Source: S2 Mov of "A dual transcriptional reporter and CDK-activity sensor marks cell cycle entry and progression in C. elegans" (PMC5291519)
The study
The authors put a live sensor for CDK (cyclin-dependent kinase) activity, first made for human cells, into the nematode C. elegans and test how it behaves in larval cells. The sensor is a fragment of human DNA helicase B fused to eGFP (DHB-eGFP), driven by the mcm-4 promoter. By design, it sits in the nucleus when unphosphorylated and in the cytoplasm when phosphorylated by CDKs.

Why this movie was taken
It follows epidermal seam cells, which lie in rows along the sides of the body, in living larvae staged at 20 hours after hatching (second larval stage, L2). No mutation or drug treatment is being tested; larvae are immobilised with muscimol on agarose. Green should be DHB-eGFP; red should be the mCherry markers for DNA (H2B) and cell membrane (PH), both from the wrt-2 promoter. Single field with two animals; the caption refers to the top one, anterior to the left. Spinning disk confocal; the methods give one z-stack (3 planes) every 2 min. No clock or scale bar is printed.

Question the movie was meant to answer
Where is the sensor in seam cells over time, does this change around division, and how do the daughter cells compare?

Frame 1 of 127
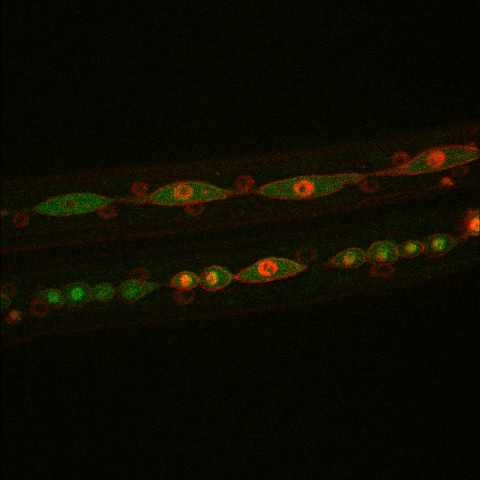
Seam cells are stem-like epidermal cells embedded along each flank in the hyp7 syncytium, whose nuclei are probably the faint round bodies beside the rows. At the L2 stage, most V-lineage seam cells are known to divide first symmetrically, which expands the row, and then asymmetrically (PMC6899014). In the asymmetric round the anterior daughter usually leaves the cycle and fuses with hyp7, while the posterior daughter stays seam.

DHB-eGFP reports the balance of CDK phosphorylation, which drives it out of the nucleus, against dephosphorylation, which lets it return. The movie tests whether this readout follows division and separates daughters with different fates.

In the upper larva, the four seam cells are still single, elongated and in interphase, joined by tapered ends. Sensor fills their cytoplasm and is not concentrated in the H2B-marked nuclei, which hold about as much or slightly less and have dark centres that are probably nucleoli. CDK is therefore already active, probably in S or G2, with division still ahead.

The lower larva appears further along: most of its cells are small, rounded and grouped in twos and fours, with sensor concentrated in their nuclei, as expected for low CDK after recent division. One spindle-shaped cell among them has no such nuclear concentration, so the lineages are not synchronous.

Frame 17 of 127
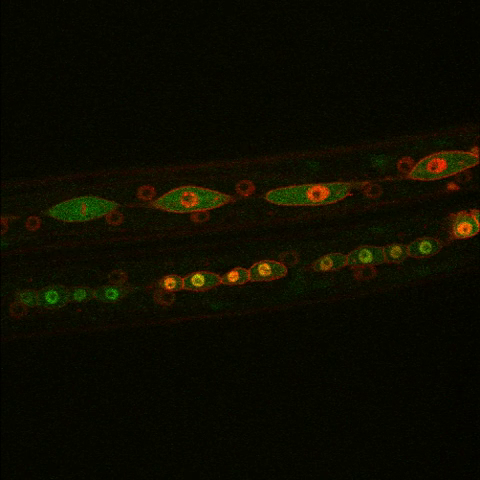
The lagging seam cell of the lower larva completes mitosis and passes from high to low CDK activity. Its H2B-marked chromatin condenses, aligns as a plate across the row by frame 5, splits into two sets at frame 7, and lies in two daughters by frame 9. The new nuclei are at first poor in sensor, then fill over roughly the next 10 to 16 minutes. Cyclin destruction and phosphatase activity probably dephosphorylate DHB, allowing import once nuclear envelopes re-form.

The daughters are unequal, and the row now alternates small and large cells, as expected after the asymmetric round. If this larva also faces the same way, the small cells are the anterior, hyp7-fated ones. Both types keep nuclear sensor, so CDK does not yet separate them.

In the upper larva, the most anterior visible cell has reached metaphase, with sensor spread around its plate; without a nuclear envelope, localisation no longer reports CDK. Its three neighbours stay in interphase, with no nuclear build-up of sensor.

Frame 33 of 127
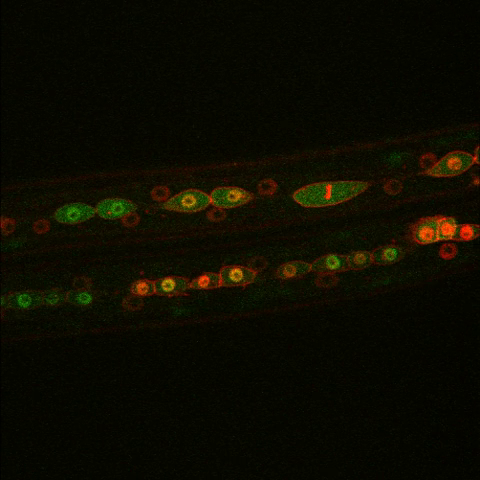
The upper larva's seam cells now pass through the symmetric L2 division in quick succession, and the sensor resets each time. The most anterior cell divides first, then its neighbour, then the most posterior; the remaining cell only now reaches metaphase, so the nuclei noted earlier as interphase were probably in late G2. The neighbour's chromatin goes from metaphase plate to separated sets within about 4 minutes (marked anaphase, t = 0). DHB-eGFP then accumulates in both daughter nuclei over about 10 minutes, reaching roughly 1.3 to 1.5 times the cytoplasmic level, consistent with CDK activity collapsing at mitotic exit. The movie prints t = 30 min on these daughters only five frames later; their nuclei fill and expand smoothly across those frames, so the printed time probably overstates the interval.

Sisters are similar in size and both have nuclear sensor, as expected of two seam-fated daughters. Low CDK after division is therefore not itself a mark of quitting the cycle.

In the late cell, sensor overlaps the condensing chromatin shortly before metaphase, probably because the nuclear envelope is becoming leaky rather than because CDK is falling.

The lower larva's small and large cells remain low in CDK.

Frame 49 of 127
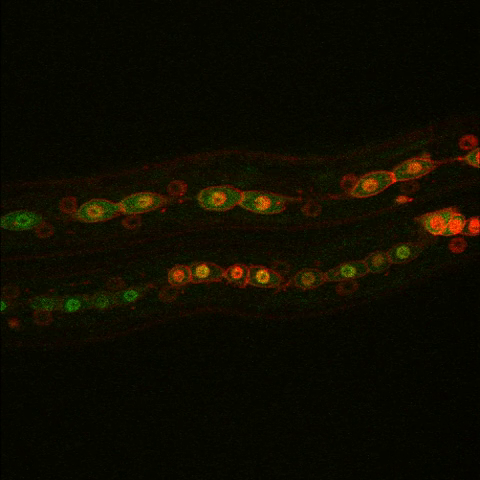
The upper larva completes this round of symmetric division as the late seam cell leaves mitosis. Its metaphase plate has become two compact chromatin masses, in daughters already pinched apart, within 6 minutes. The chromatin then opens into round nuclei over about 10 minutes as DHB-eGFP enters them, repeating the earlier fall in CDK activity. The daughters are similar in size and sensor pattern.

The older sister pairs now show less contrast between nuclear and cytoplasmic sensor, most clearly the pair just anterior to the late one. This probably means CDK is rising again in both sisters, ahead of the asymmetric round, though the overlapping H2B signal makes it tentative.

Thin membrane processes reach between neighbouring pairs, consistent with seam cells rebuilding contacts after division.

In the lower larva, the large cells keep strong nuclear sensor. The small cells carry less sensor overall, perhaps from weaker mcm-4 promoter activity or a smaller inheritance, and remain outlined by membrane, so fusion with hyp7 is not yet evident.

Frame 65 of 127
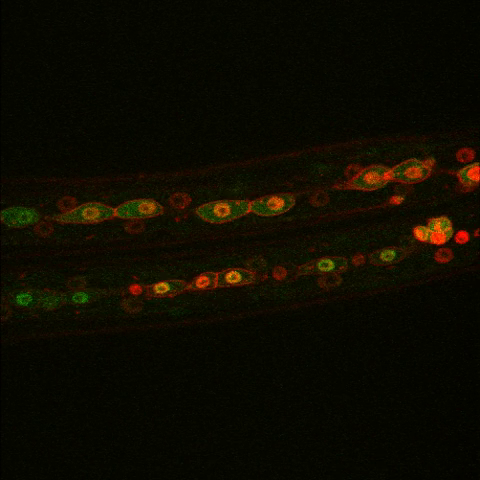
The anterior daughters in the lower larva now leave the seam and fuse with hyp7. One small cell near the posterior end of the alternating row fuses first, by frame 59, and at least two others follow within about 10 minutes. The small cell between the compact posterior cluster and its spindle-shaped neighbour does the same by frame 65. Each loses its membrane outline and sensor almost together, leaving a compact H2B-marked nucleus. This is expected when cytoplasm mixes through fusion pores and DHB-eGFP dilutes into the syncytium, so sensor loss here does not report CDK. Another small cell still has its outline, so fusion is staggered. The large sisters stay intact with sensor about twice as concentrated in the nucleus as outside, still low in CDK, and extend tapered ends, probably to restore seam contacts.

The upper larva's sister pairs elongate, and their nuclear excess of sensor is slipping, supporting a slow rise in CDK. The pair that divided last still shows a clear nuclear ring, so it lags.

The compact posterior cluster appears to gain cells, after a plate-like chromatin bar at frames 60 to 61; it is probably the V5-derived postdeirid lineage.

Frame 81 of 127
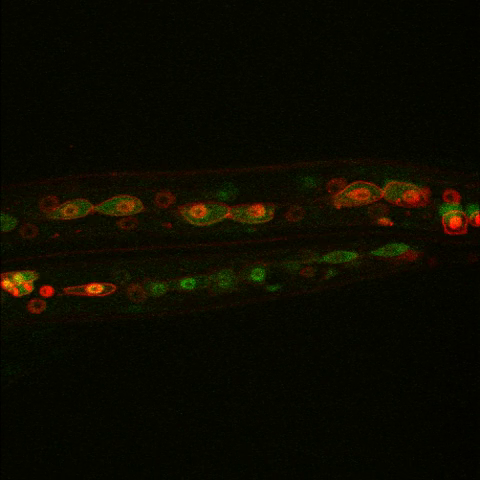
A seam-derived cell in the upper larva now re-enters mitosis well ahead of its neighbours. The anterior member of the most posterior visible pair shows a large, bright nucleus, forms a metaphase plate by frame 75, and separates two chromatin sets by frame 78. Its sister is still in interphase, so the two differ in cycle timing. This fits V5.pa, the postdeirid neuroblast (PMC6899014), though identity is inferred; the pairs ahead would then be V4, V3 and V2. Movement between channel exposures displaces sensor from H2B here in frame 81, so nuclear return cannot be judged.

Those pairs stay undivided, and CDK rises in them slowly rather than switching. Sensor is now about even between nucleus and cytoplasm in the V2 and V4 pairs, while the last-divided V3 pair still shows a nuclear ring, so recovery probably follows the order of division.

In the lower larva, another plate-like chromatin bar appears in the compact cluster at frame 78 beside cells with nuclear sensor, supporting continued postdeirid divisions. The large seam daughters remain low in CDK until the animal slides forward. The spindle-shaped seam cell now exposed behind the cluster also has nuclear sensor. The remaining small cell keeps its outline through frame 78, so its fusion is still pending when it leaves view.

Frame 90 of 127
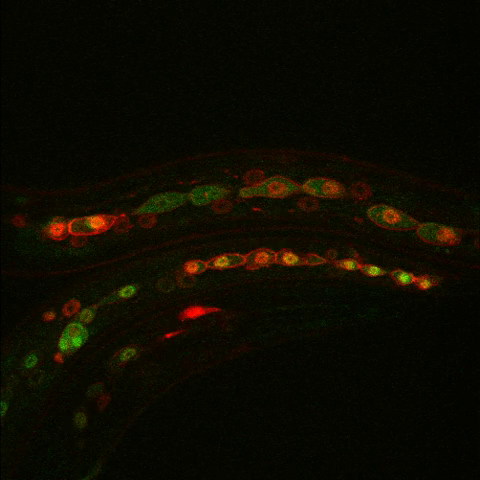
The precocious division in the upper larva now ends in a fall in CDK activity, and the cell behind it follows through mitosis. By frame 83 the two new cells, one larger and one smaller, carry sensor in their H2B-marked nuclei about 10 minutes after chromatin separation. The larger stays that way through frame 89. The neighbouring cell, probably their aunt V5.pp, forms a plate at frame 83. By frame 87 a small, round-nucleated cell occupies its place, and body bending at frame 88 brings its larger posterior sister into view, with sensor already overlapping the nucleus. The division is therefore unequal, with the small daughter anterior.

The V2 to V4 pairs remain undivided. Their sensor is spread through nucleus and cytoplasm, consistent with CDK at intermediate levels and still rising before asymmetric division. At frame 90 the larva slides back, so more anterior cells enter view: a pair with weak H2B, probably V1, and ahead of it a strongly membrane-marked cell with nuclear sensor.

The contiguous row now exposed in the lower larva mostly shows nuclear sensor, consistent with low CDK. Because a different body region or flank is in view, this is not evidence of new divisions or restored seam contacts.

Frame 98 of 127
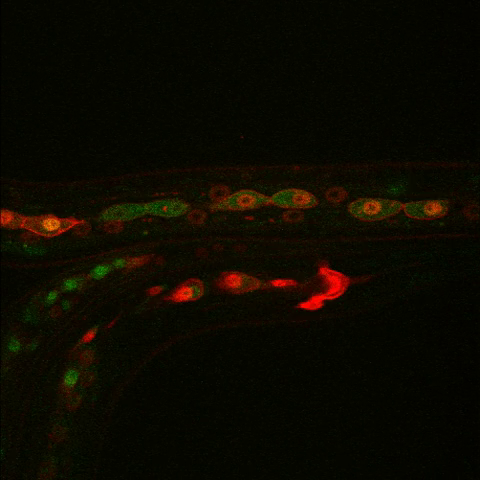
The upper larva's seam sisters continue their slow climb in CDK activity and have not yet started the asymmetric division. In the V2 pair, DHB-eGFP fills the cytoplasm and has dropped below it in the round H2B-marked nuclei, with a nuclear-to-cytoplasmic ratio near 0.8 to 0.9. In the V3 pair, which divided last, the nuclei still hold slightly more sensor than the cytoplasm, and the posterior sister holds a little more than the anterior one. No chromatin plate forms in either pair, so these cells are in interphase, probably S or G2. The next pair forward, probably V1, also keeps abundant cytoplasmic sensor, but its H2B is too faint to judge the nuclei. The strongly membrane-marked cell anterior to it carries sensor in its nucleus, consistent with lower CDK and a different schedule; its position suggests the H lineage.

The lower larva shifts repeatedly, so its cells cannot be followed. The string of sensor-filled nuclei with little mCherry appears low in CDK, but could be seam cells with weak wrt-2 markers or ventral cells. The intensely mCherry-marked cells entering view reflect movement, not a change of state.

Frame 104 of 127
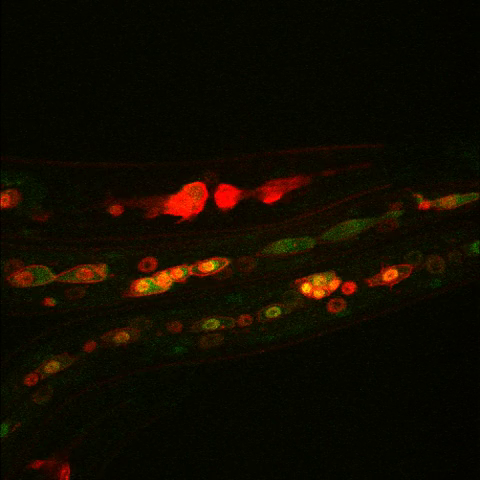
The upper larva's seam sisters stay undivided for at least another 10 minutes. Through frame 103, the V2 nuclei remain poorer in DHB-eGFP than the cytoplasm, while the V3 nuclei remain slightly richer, and no chromatin plate appears. Neighbouring lineages therefore sit at different points of the CDK rise, with no visible mitosis.

A large jump in frame 104 exposes other body regions. In the middle body, the upper larva's more posterior part, four contiguous cells of unequal size carry nuclear sensor behind the V4 pair, whose sensor is mostly cytoplasmic. This is the early-dividing V5 group, with V5.pp's large posterior daughter now clearly low in CDK. Behind it lies a second undivided pair with weak H2B and cytoplasmic sensor, by position probably V6, so V5 stands alone between cycling neighbours.

In the row below, probably the lower larva's, large outlined cells keep nuclear sensor and alternate with compact, sensor-poor H2B nuclei lacking outlines. Fusion with hyp7 therefore looks complete for the anterior daughters visible here, while their seam sisters stay intact and low in CDK. The compact postdeirid cluster also retains nuclear sensor. The intensely marked cells in the tapered body end are newly exposed.

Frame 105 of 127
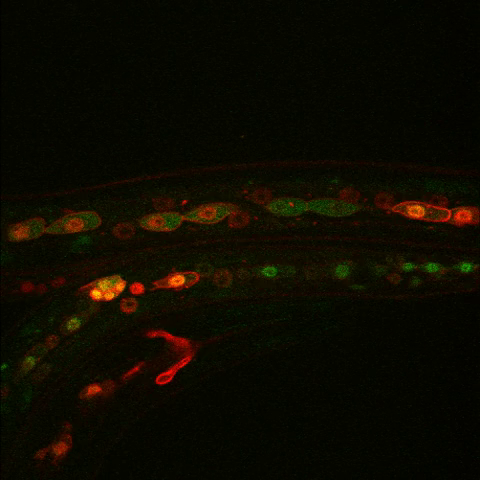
The upper larva has turned end for end between frames, but its seam cells hold their CDK states. The neighbour order is now reversed: the V3 and V2 pairs, then the weak-H2B V1 pair, then the strongly membrane-marked cell, which is therefore still anterior to V1. In the V2 pair DHB-eGFP stays cytoplasmic and low in round H2B-marked nuclei with dark centres. V3 is more evenly filled. Neither pair forms a plate, so these cells remain in interphase, before any visible asymmetric division. V1 is also rich in cytoplasmic sensor, but H2B is too faint to judge its nuclei. The strongly marked cell keeps nuclear sensor, consistent with low CDK.

This is the same set of neighbours seen at frame 98, so the change of view reports movement and not a change of cell state.

In the lower larva, the compact postdeirid cluster and the spindle-shaped seam cell behind it are matched across the shift. Both retain nuclear sensor, and the cluster adds no visible cell. The branched, membrane-marked structure is newly exposed and shows no shape change by itself.

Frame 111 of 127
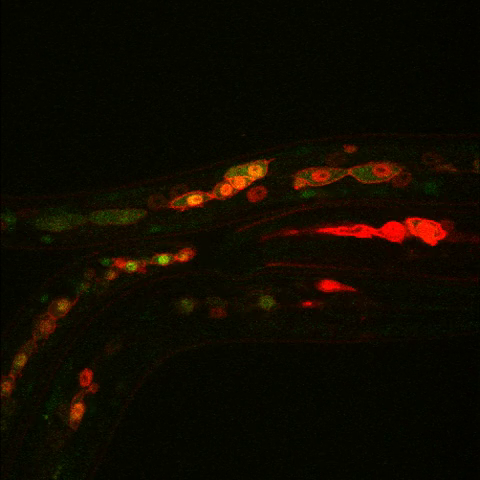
The upper larva's seam pairs stay undivided for another 12 minutes or so while its CDK states hold. In V2, DHB-eGFP stays in the cytoplasm and low in intact, round H2B-marked nuclei. In V3 the posterior sister still carries more nuclear sensor than the anterior one, a difference that persists although the larva has turned around, so it is unlikely to come from viewing position alone. No plates form, so these cells are still in S or G2.

By frame 111 the larva has slid along, so V4 and more posterior cells are seen: the V4 pair, the contiguous group of small and larger cells with nuclear sensor, and beyond them a second weak-H2B pair, probably V6, with cytoplasmic sensor but unreadable nuclei. This V6 pair is not the V1 pair seen beside the strongly marked anterior cell up to frame 109. The group between V4 and V6 is the V5 lineage, low in CDK between neighbours still on course to divide.

In the lower larva, the matched postdeirid cluster and spindle cell keep nuclear sensor through frame 107. A sensor-rich, mCherry-poor cluster then comes into view, probably a postdeirid cluster on the other flank with weak markers; movement, not division, brings it there.

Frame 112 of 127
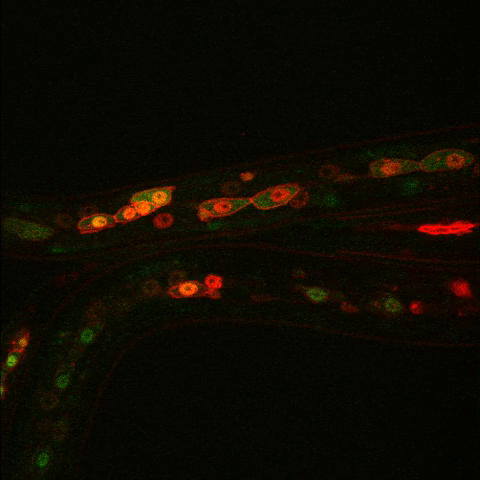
The upper larva's seam cells hold their CDK states while both bodies slide, so the different view is not a cell-cycle transition. The V5 group keeps DHB-eGFP in the nuclei of both its small and large cells, consistent with low CDK after division. The V4 pair beside it keeps sensor mostly in the cytoplasm, most clearly in the anterior sister, with intact nucleolar centres and no plates, so CDK activity persists in interphase. The V3 pair, back in view beyond it, has a similar cytoplasmic pattern, less clearly in the sister nearer V5. Early mitotic exit is therefore confined to the V5 group among the readable cells here.

In the lower larva, a large cell recognisable across the shift retains nuclear sensor beside a compact, sensor-poor cell. The widely spaced, sensor-filled nuclei with little mCherry, alternating with faint sensor-poor H2B nuclei, fit seam cells between fused hyp7 nuclei on a region where the wrt-2 markers are weak, though ventral cells cannot be excluded.

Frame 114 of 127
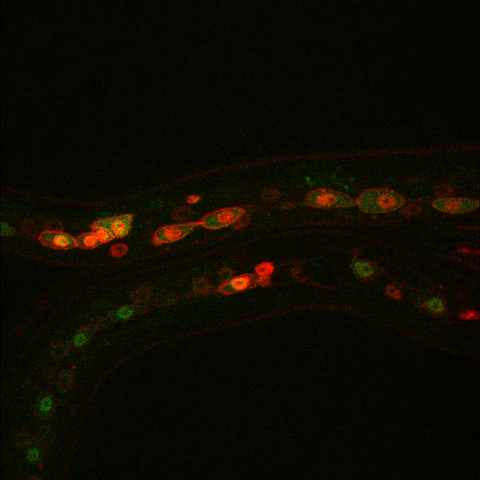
The upper larva's seam cells keep their split in CDK state over these 4 minutes, with no visible division. All four cells of the V5 group retain nuclear DHB-eGFP. The large cell nearest the V4 pair also carries much sensor in its cytoplasm, so its CDK activity may be intermediate rather than fully low. In the V4 and V3 pairs the anterior sisters have the more clearly sensor-depleted nuclei, with ratios near 0.6 to 0.8, while the posterior sisters stay close to even. Dark centres and the lack of plates keep all four in interphase, so the anterior sisters may simply be further along. The anterior V3 sister looks plumper at frame 114. This could be early rounding before mitosis, but its nucleus is intact and body bending could do the same.

The lower larva slides away and largely back. The large cell beside the compact H2B nuclei returns with nuclear sensor. The contiguous, membrane-marked row briefly exposed at frame 113 also has mostly nuclear sensor, consistent with low CDK; its identity is uncertain, and its appearance reflects movement, not proliferation.

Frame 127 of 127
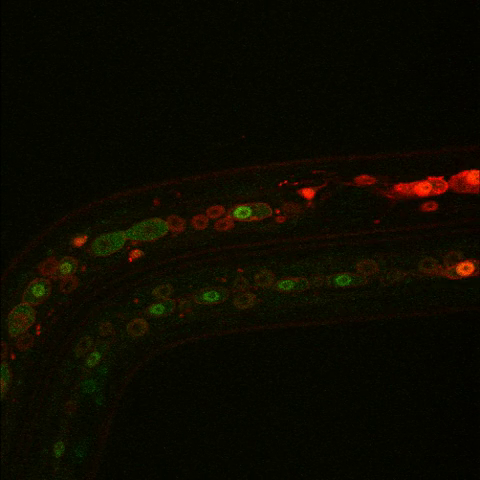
The asymmetric division begins in one of the undivided seam pairs. One sister of the pair next to the weak-H2B pair forms a chromatin plate at frame 116, pulls it into two sets with a waist between them at frame 117, and is two cells by frame 118, while its sister stays in interphase. DHB-eGFP is nuclear in both daughters by frame 123, about 12 minutes after anaphase, consistent with CDK falling at mitotic exit whatever their size or future fate. The smaller daughter lies toward the branched cell and the strongly marked body end. The V5 group lies the other way along this row, so the smaller daughter is anterior, as expected, and the divider is probably the anterior V2 daughter. Later fates are not seen.

The undivided weak-H2B pair, probably V1, keeps cytoplasmic sensor, so CDK activity persists there.

From frame 115 the V5 group is a mirror image of its earlier layout, and V4 rather than V6 has weak H2B. The upper larva has therefore probably rolled to its other flank, unless another animal is in view, so this cell cannot be traced to the pairs followed before. That V5 is already divided here too supports its early schedule. The row passes through the lower body position at frames 120–123, so upper and lower no longer identify the larvae. The other row's outlined cells keep nuclear sensor and alternate with sensor-poor nuclei, as expected of low-CDK seam cells.

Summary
Seam cells cycle with DHB-eGFP reporting CDK activity: the sensor leaves the nucleus as CDK rises and returns when mitotic exit lowers it. At 2 min per frame, the lower larva began ahead of the upper. Its last lagging cell divided by frame 9 (16 min), and at least four small, probably anterior, daughters then fused with hyp7 around frames 59–65 (116–128 min). Their large seam sisters kept nuclear sensor while followed.

The upper larva's four single cells, without nuclear concentration of sensor at first, divided symmetrically between about frames 17 and 49 (32–96 min). Sensor entered both daughter nuclei of each pair within roughly 6–16 min, then left gradually: the V2 pair was about even by frames 70–80 (138–158 min) and depleted by frames 91–103, while the last-divided V3 pair lagged. The probable V5 lineage divided early (frames 75–88, 148–174 min). One probable V2 daughter, on what seems to be the other flank, divided asymmetrically at frames 116–117 (230–232 min). The larvae slid from frame 90; the upper one turned end for end at frame 105 and probably rolled at 115. The printed 30 and 44 min labels run 20 min ahead of the frame count, and no break in the cells supports them.

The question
The movie answers the localisation question clearly and the daughter comparison partly. The sensor is spread through the cell or mainly cytoplasmic in interphase cells awaiting division (frame 1), surrounds the chromatin in mitosis when there is no envelope to sort it (frame 17), and is nuclear soon after division (frames 33 and 49). Symmetric daughters both go from high to low CDK at mitotic exit and then climb again over roughly one and a half to two hours. They broadly match, but in the V3 pair the posterior sister kept somewhat more nuclear sensor. Asymmetric daughters both start with nuclear sensor (frames 9–17 and 123–127). Their later CDK states cannot be compared fully, because small daughters lose sensor as they fuse (frames 59–65), and late identities are uncertain after the slides and turns.

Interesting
First, the two divisions reset the sensor to different depths. Symmetric daughters reach a nuclear-to-cytoplasmic ratio of only about 1.3–1.6 and drift down, whereas the lower larva's large asymmetric daughters hold about 2 for at least 2 hours. In other C. elegans lineages, cells that will cycle leave mitosis with rising CDK and quiescent ones stay low, with CKI-1 anti-correlated with CDK activity (PMC7880687); the asymmetric division may likewise impose a pause. I am fairly confident of the difference, less of the cause, since it compares two animals. Ratios after cki-1 RNAi would test it.

Second, the probable V5.pa divides while its neighbours remain in interphase, so lineage identity may override shared stage timing. The early division is clear, and a second, mirror-image V5 group had also divided ahead of its neighbours, but cell identity is inferred. A postdeirid reporter, and lin-22 mutants, in which V1–V4 often make extra postdeirid neurons (PMC5690688), would test this.

Third, the lower larva's small daughters hold less sensor by frame 49, before visible fusion at frame 59. They may lower mcm-4 expression as they leave the cycle, inherit less, or already leak through early pores. My confidence is moderate. Imaging in eff-1 mutants, where these cells do not fuse (PMC8105389), with a second cytoplasmic marker, would separate these.

